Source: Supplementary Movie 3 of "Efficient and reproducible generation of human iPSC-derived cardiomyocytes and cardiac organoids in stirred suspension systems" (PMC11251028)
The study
The authors differentiate hiPSCs into cardiomyocytes either as embryoid bodies in stirred suspension or as a conventional adherent monolayer, and compare the resulting cells.

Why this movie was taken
It shows the monolayer culture at differentiation day 15; a companion movie shows the suspension culture at the same day. In the monolayer protocol, hiPSCs are plated on Geltrex-coated 12-well plates, treated with the Wnt activator CHIR99021 for 48 h, then the Wnt inhibitor IWR-1 for 48 h, and given insulin from day 7. The comparison in the text uses the control line WTC-Cas9 (from WTC-11, male, wild type); the movie legend does not name the line. Single panel, greyscale transmitted light; no fluorescent marker is mentioned for this movie. No clock is printed and the frame interval is not stated. Scale bar (black, lower right) 250 µm.

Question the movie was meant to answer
Does this culture show any spontaneous contractile activity at day 15, and if so where in the field, how often and how regularly?

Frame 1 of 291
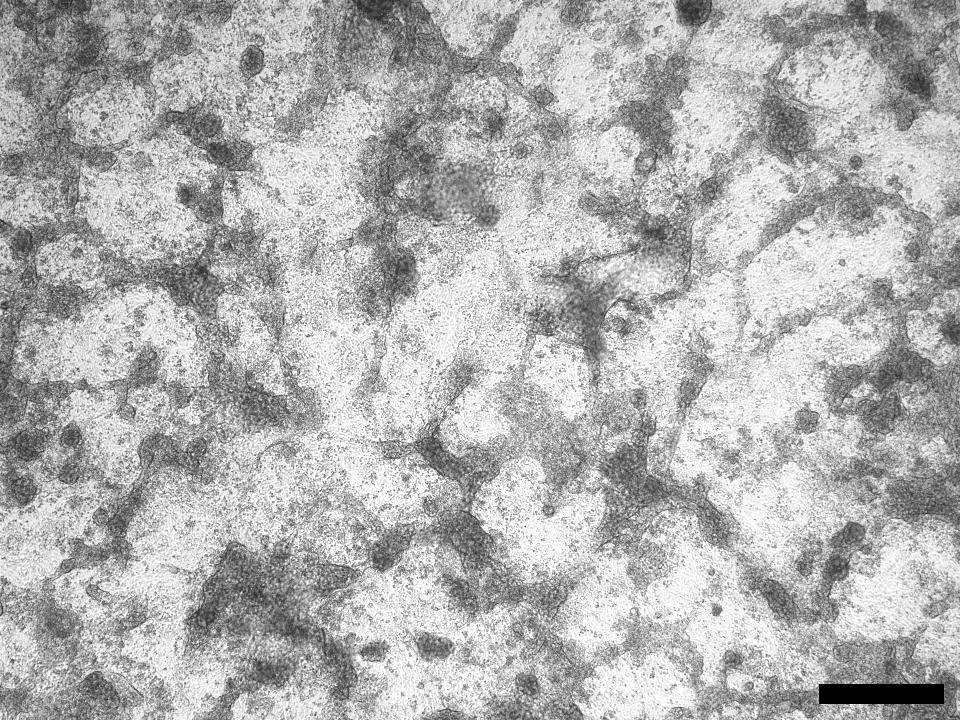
By day 15 these hiPSC derivatives no longer form an even sheet. They have gathered into a branching network of thick, multilayered cords and clumps, roughly 50 to 100 µm across, separated by thinner, paler cell layers a few hundred micrometres wide; contrast here comes largely from tissue thickness. Near the centre, cords taper into taut-looking strands and part of one lies out of focus, so it is probably lifted off the Geltrex and under tension between its attachments.

The Wnt pulse pushes cells toward mesoderm, and later Wnt inhibition lets cardiac progenitors become cardiomyocytes. In other work, such immature cardiomyocytes fire by themselves: HCN current and calcium cycling with sodium-calcium exchange drift the membrane to threshold, L-type channels admit calcium, the sarcoplasmic reticulum adds more, and troponin-gated sarcomeres shorten. Gap junctions carry each action potential onward, so connected muscle beats together, whereas non-myocytes or breaks can delay or block it.

The movie tests whether this tissue beats, and whether it does so as one network or as separate islands with their own rhythms. A still frame cannot distinguish relaxed from contracted muscle, nor cardiomyocytes from unlabelled stromal cells. The cords are plausible muscle, but that is a guess until something shortens and recoils.

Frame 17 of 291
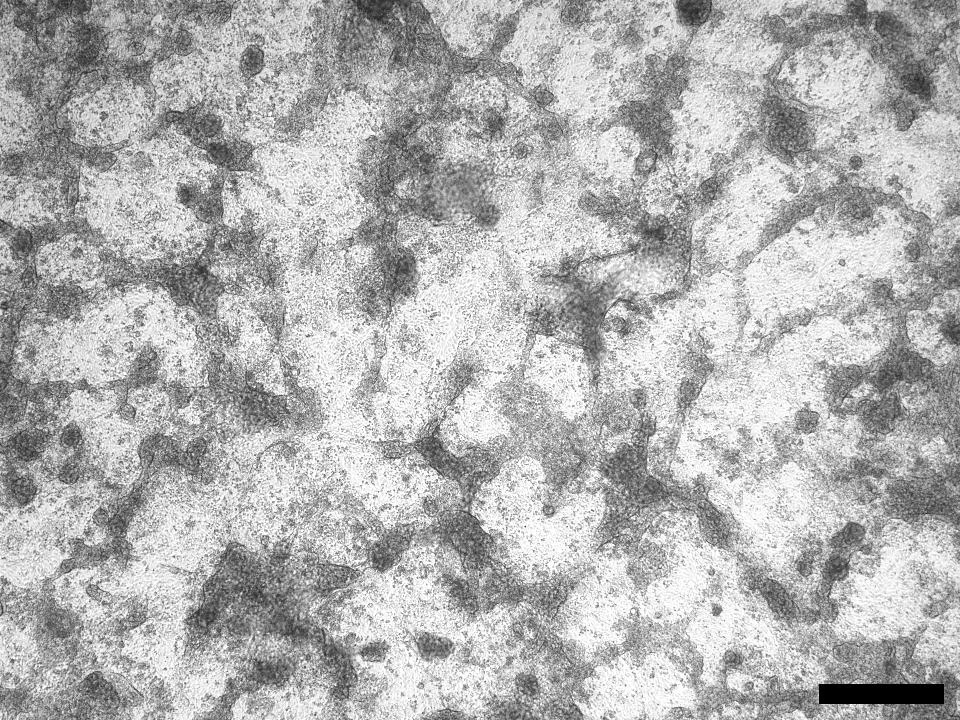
The culture beats spontaneously, and its sites contract one after another rather than together. A curved cord just below the lifted cord is already displaced at the start and recoils. At about frame 7 the strand to the upper clump pulls the lifted cord toward that clump. The lifted cord then swings past rest toward a thick, out-of-focus patch about 0.4 mm away, which follows at frame 10 and peaks near 13. A branched cord and a lower clump on another side contract at nearly the same time, and the far end of the curved cord peaks as the others relax at frame 17.

Tissue moves only 1 to 2.5 µm. Still, a rise over a few frames and a slower recoil are what calcium-driven sarcomere shortening should produce, so functional cardiomyocytes are present. The strand-to-patch lag suggests conduction, although one site can also tug another passively. Outer cords about 0.75 mm from the lifted cord, beyond the patch, stay still, so the field does not act as one muscle.

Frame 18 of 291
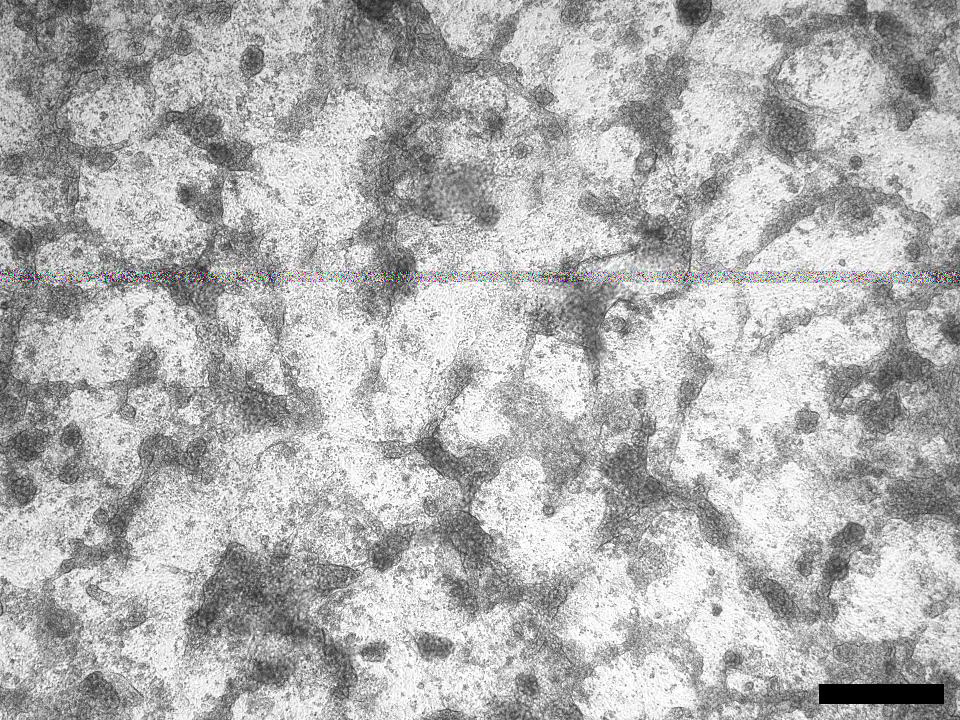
The central muscle is relaxing from its beat. In this single step the patch and lifted cord each recover part of the last half micrometre toward rest, while the branched cord and lower clump also recoil. The far end of the curved cord is still contracted and holds the curved cord displaced toward it, so neighbouring muscle is in a different phase of its cycle.

The band of image noise is a recording fault, not a contraction wave. It hides only a thin strip across the top of the lifted cord and part of the outer cords. Relaxation in heart muscle follows calcium removal from the cytosol, chiefly by SERCA and sodium-calcium exchange in other work, but an unlabelled image shows only the mechanical result.

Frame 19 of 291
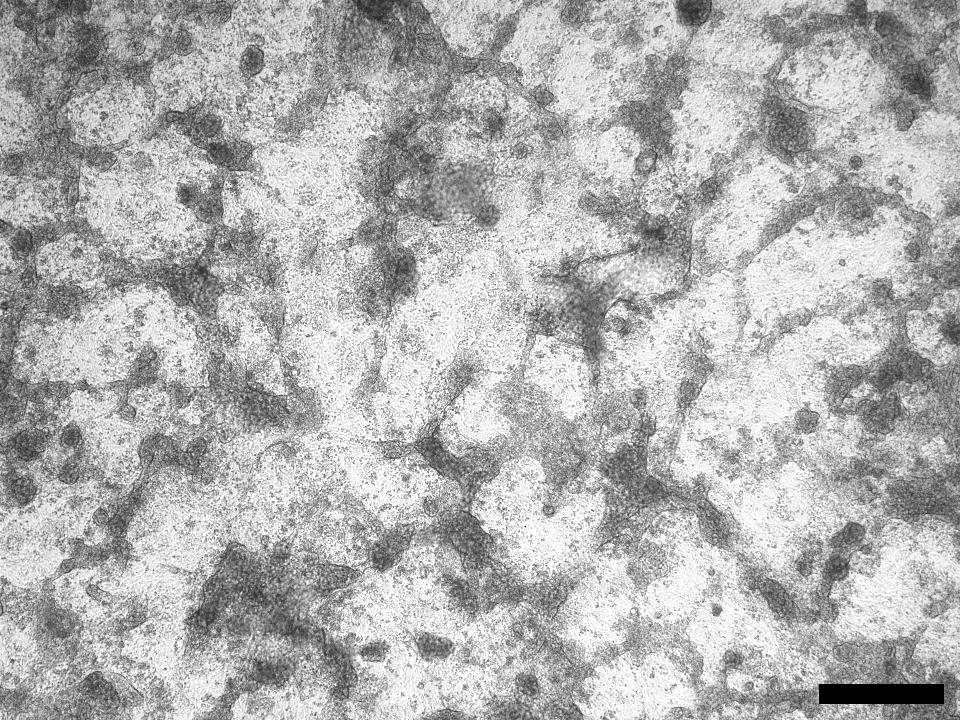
As the central muscle finishes relaxing, a new contraction begins in another part of the culture. The patch and lifted cord are within about 0.2 µm of rest, while a short outer cord has moved about 1 µm and the thicker outer cords next to it are just starting. Their activation is therefore out of step with the central beat by roughly ten frames.

The delay has two readings. An impulse from the centre may creep slowly across poorly coupled tissue, or the outer cords may have their own pacemaker. One beat cannot separate these. The strip hidden by noise is clear again, and the strand there is continuous, so force at least can pass between the upper clump and the lifted cord.

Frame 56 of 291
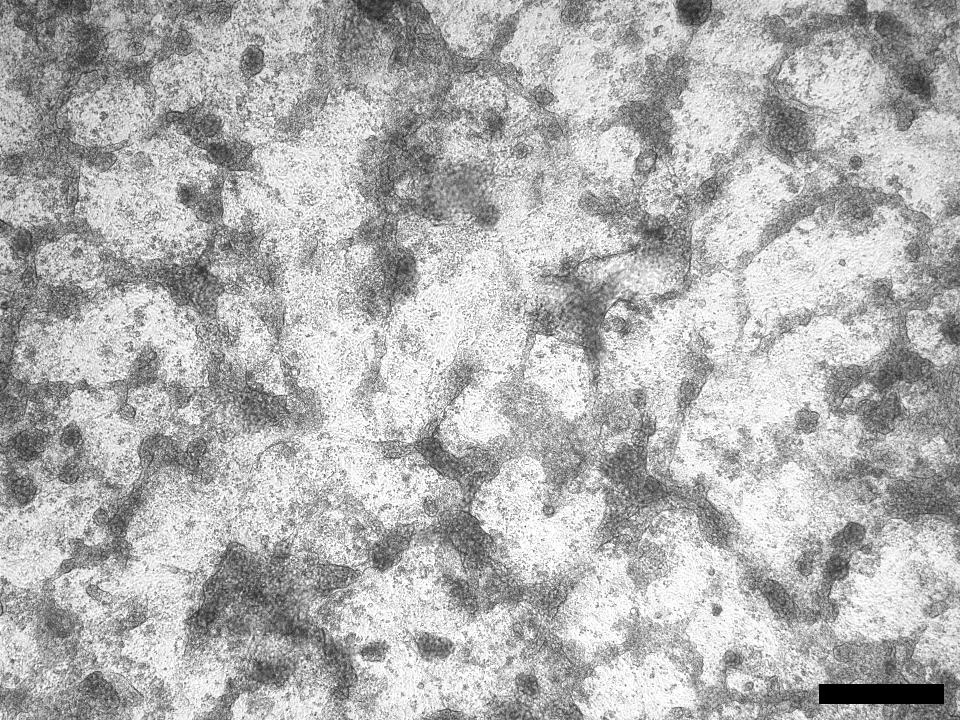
The culture shows several rhythms side by side. The outer cords complete a strong beat that peaks near frame 23, with no matching beat in the centre. The branched cord and lower clump beat again near 45. The strand, lifted cord, upper clump and patch rest until their second beat, with onsets from about 47 to 51 and peaks near 53. The far end of the curved cord beats twice, about 23 frames apart, and a clump in the corner about 0.85 mm from the lifted cord does the same in a different phase.

Between roughly frames 30 and 34 almost every site is at rest together, so a short glance would miss the activity. The central beat repeats its earlier order, strand first and patch last, which supports conduction along this group. The other sites are separate enough to keep their own timing, probably because few gap junctions or mostly non-muscle cells join them.

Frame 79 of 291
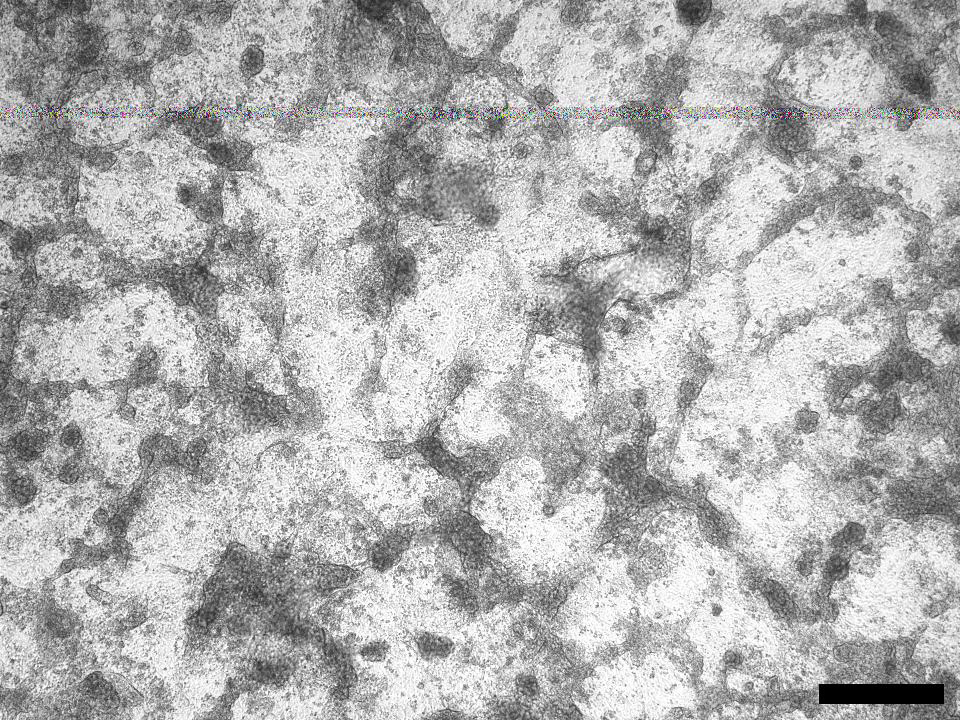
The central group beats again after a much shorter pause, about 24 frames instead of 40, so its rhythm is irregular. The curved cord is drawn toward the lifted cord from about frame 68, the strand and lifted cord move at 72 to 73, the upper clump at 74 and the patch at 75. The patch is still displaced about 1.5 µm at the end of the interval. The branched cord starts at about 77, as it did soon after the first central beat.

Before this, near frame 62, the far end of the curved cord contracts and tugs the curved cord the opposite way. The same cord is thus pulled by two rhythms, which explains its alternating small and large movements. The fixed order, curved cord to patch over about 0.7 mm, takes about as long as a twitch itself. That is slow for heart muscle and suggests sparse coupling, probably through non-muscle cells; in other work, fibroblast bridges slowed conduction between myocyte networks (PMC3123623).

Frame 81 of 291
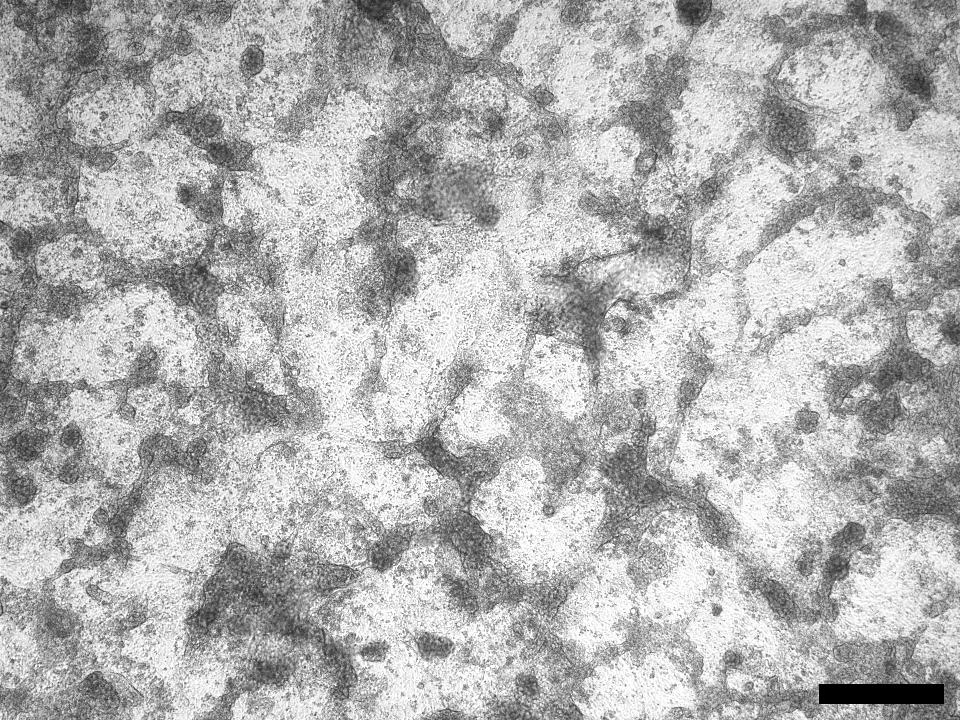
Contraction is ending in the central group and reaching its peak elsewhere. Over these two steps the patch relaxes from about 1.6 to 1.0 µm and the lifted cord from about 1.0 to 0.5 µm, while the branched cord reaches its full displacement of about 1.4 µm and the lower clump holds about 0.8 µm. The far end of the curved cord and the outer tissue are beginning their next beats.

These opposite phases show that one excitation does not activate the whole field at once. The branched cord and lower clump, which peak together, may share a pacemaker or be coupled, though a shared tug would look similar. The upper strip hidden by noise is clear again and is relaxing with the rest of the upper clump.

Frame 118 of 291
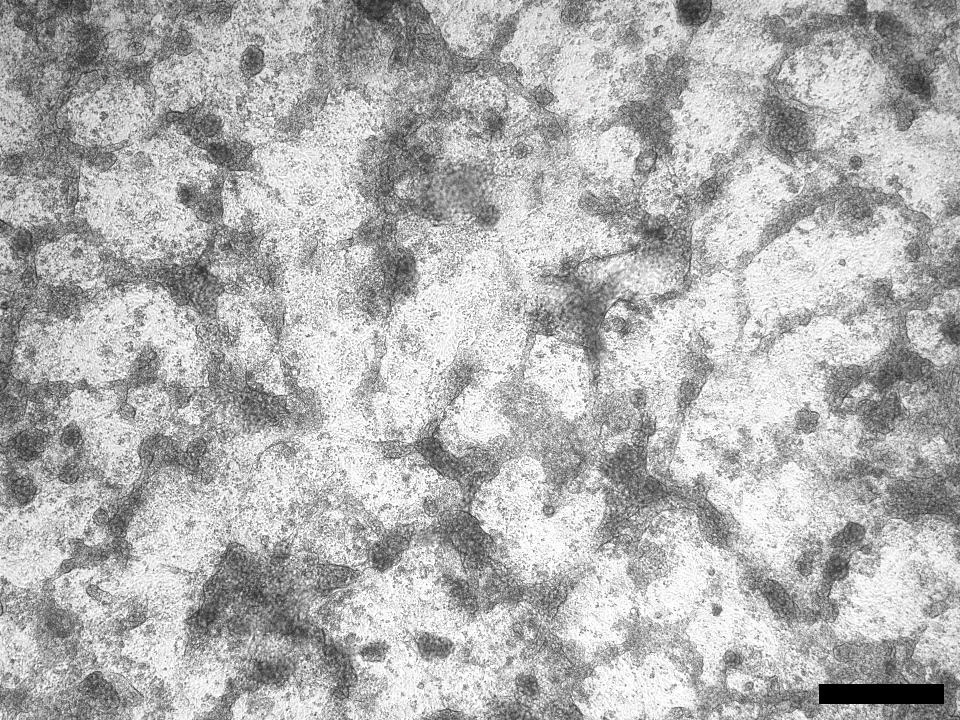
The central group now contracts in the reverse order and more weakly at one end. After a clump at the edge of the culture starts at about frame 92, the patch is displaced by 95, the upper clump starts at 101, the lifted cord and strand at 103 to 104, and the curved cord at about 107. The lifted cord moves about 0.9 µm instead of 1.3 µm, and without its usual first pull toward the upper clump.

The movie suggests that this network can be entered from either end, probably by competing pacemakers with the leader changing from beat to beat. The images jump at frame 95 and repeat to 98, so the start in the patch is uncertain by a few frames. Elsewhere the outer cords beat near 85, 62 frames after their last beat. The branched cord beats near 113, and the corner clump keeps its steady interval of about 22 to 23 frames. The edge clump is contracting again as the interval ends.

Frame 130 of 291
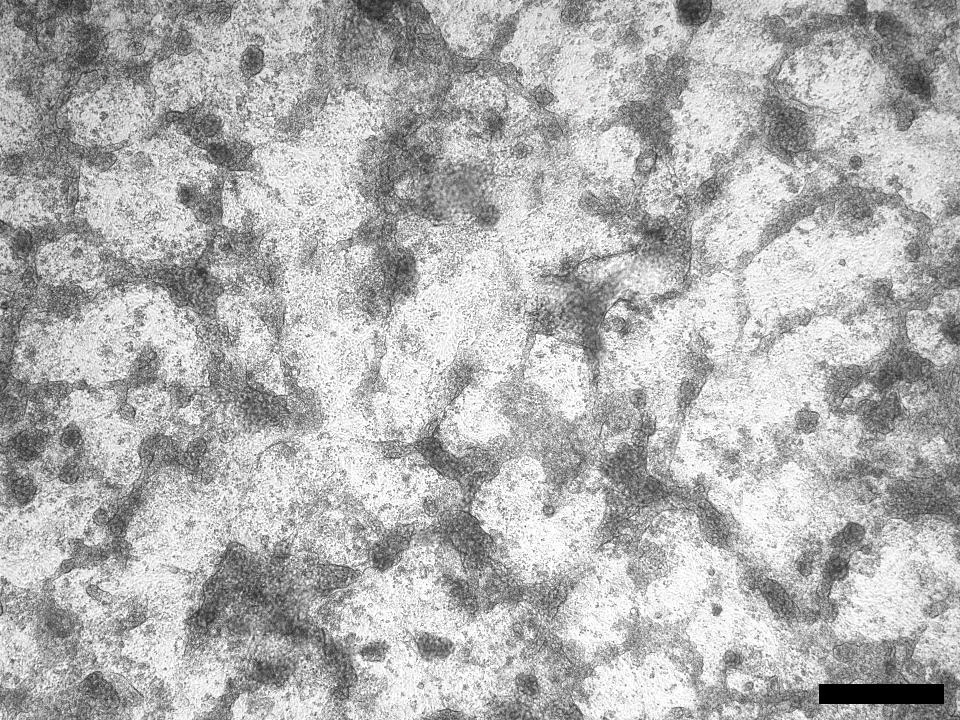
The patch leads the central group again, and several other sites contract close behind. The edge clump relaxes as the patch starts at about frame 122 and peaks at 124. The upper clump, strand and lifted cord follow at about 127, again with smaller movement than when the strand leads. That repeats the reversed order of the previous beat and makes a second entry point for excitation more likely.

The outer cords also start at about 127 and reach about 1.5 µm by the end, and the far end of the curved cord beats on schedule. Coincidence need not mean coupling, since these sites were far apart in phase earlier. Some images are repeated and the tissue steps abruptly between frames 127 and 128, so lags of one or two frames should not be trusted here. The quiet spells at each site are pauses between beats, not a lack of working muscle.

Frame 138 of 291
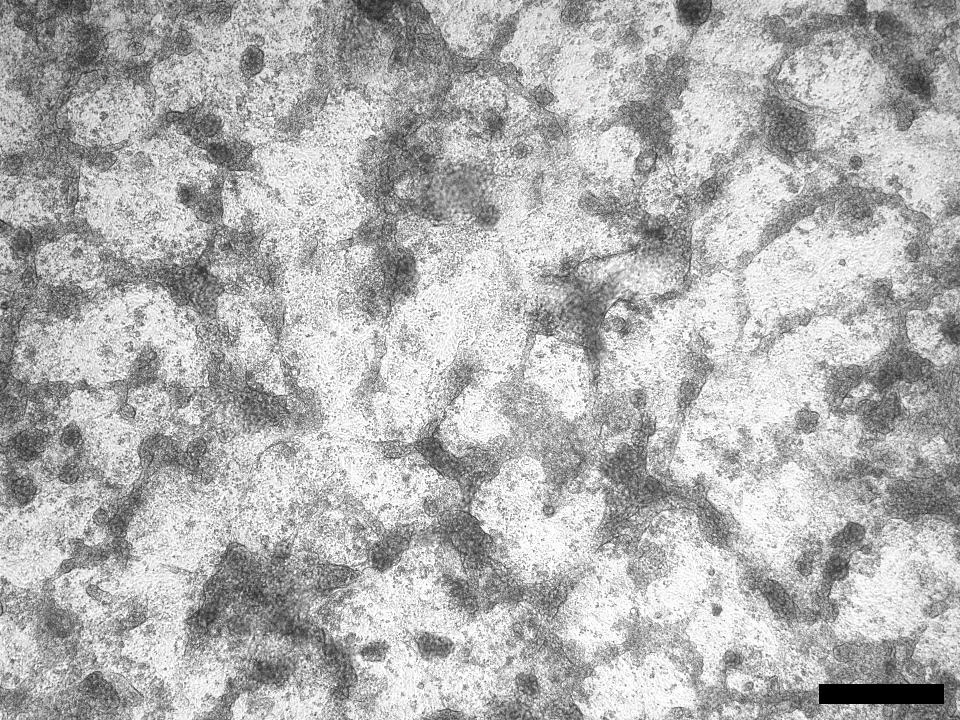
One set of muscle is relaxing while another takes over. The outer cords, strand and lifted cord return almost to rest by frame 138. The branched cord is found contracted at 131 and recoils, while the lower clump starts at about 135 and reaches about 0.8 µm. The corner clump peaks near 136, still about 22 to 23 frames after its previous beat, and the edge clump is starting once more.

The branched cord and lower clump had started together until now, but here appear several frames apart. The recording repeats one image from 131 to 134, so part of that gap is uncertain. If it is real, their coupling is intermittent, as reported for myocyte networks joined through fibroblasts (PMC3123623). Their interval has also shortened to roughly 20 to 24 frames, so this pair does not keep a steady rate, unlike the corner clump.

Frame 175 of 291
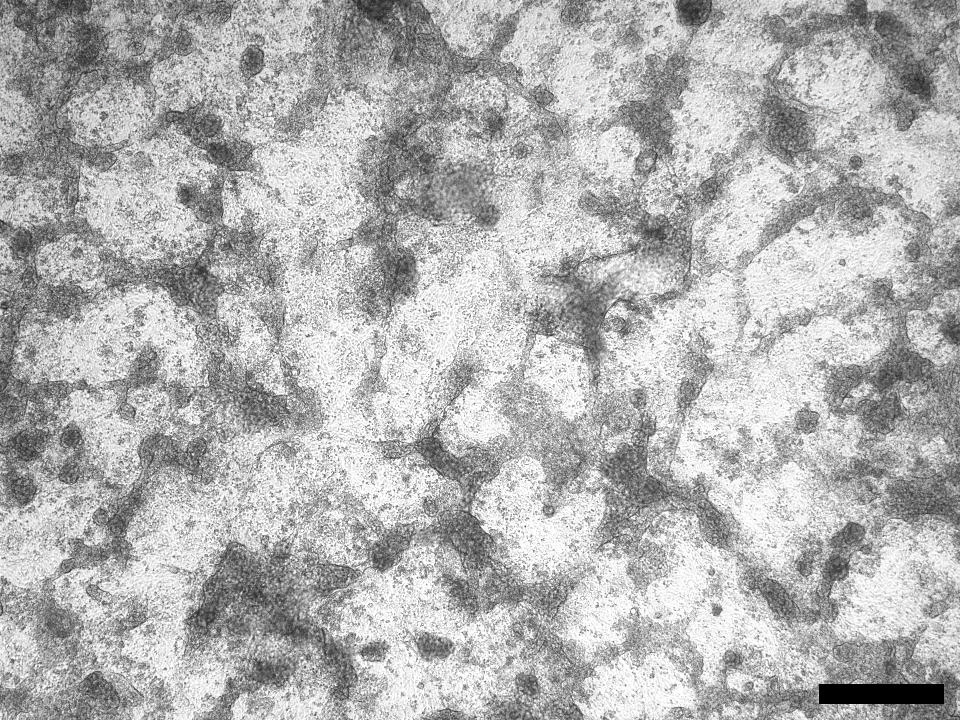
A beat in the central group fails to spread, and the next one comes from the other end. The patch contracts from about frame 143 and peaks near 147 at about 1.5 µm, but the upper clump moves only about 0.5 µm and the lifted cord hardly at all. Then the curved cord moves toward the lifted cord near 155, and the strand and lifted cord follow at 161, the upper clump at 162 and the patch at 165.

This looks like conduction block between the patch and the lifted cord, perhaps because the bridge is thin or was still refractory. The movie shows only force, so the block is inferred. The patch's full twitch with little movement in the lifted cord also shows that most lifted-cord motion is not simply a passive pull. The branched cord and lower clump beat near 160, the outer cords near 170, and the far end of the curved cord keeps its regular beat, contracted again at 175.

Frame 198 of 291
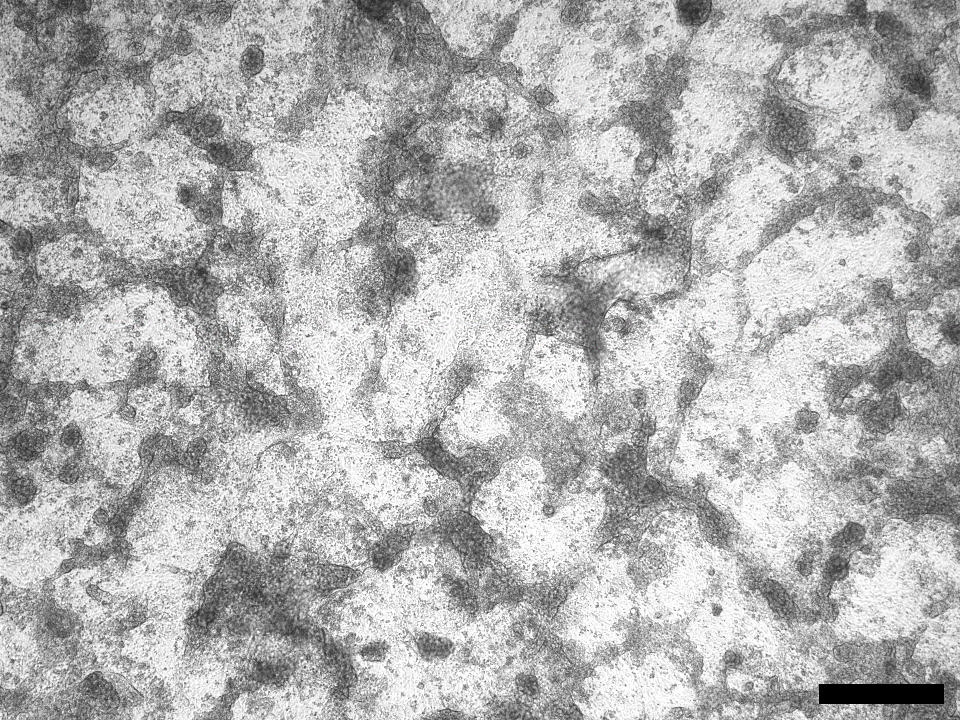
The central group beats again from the curved-cord end, 25 frames after its last beat. The curved cord starts at about frame 181, the strand and lifted cord at 185 to 186, the upper clump at 187 and the patch at 190. The branched cord and lower clump contract with the patch, peaking near 194. Meanwhile the corner clump and the far end of the curved cord keep their intervals of about 22 to 23 frames.

At the last step the patch and branched cord are suddenly at rest, and the outer cords are at full displacement, about 1.5 µm, having been still at 197. Their normal rise takes several frames, so some images are missing here and the step is not an unusually fast twitch. The outer cords did contract about 32 frames after their last beat, much sooner than the 62 frames they once waited, so their pacemaker or their input is irregular.

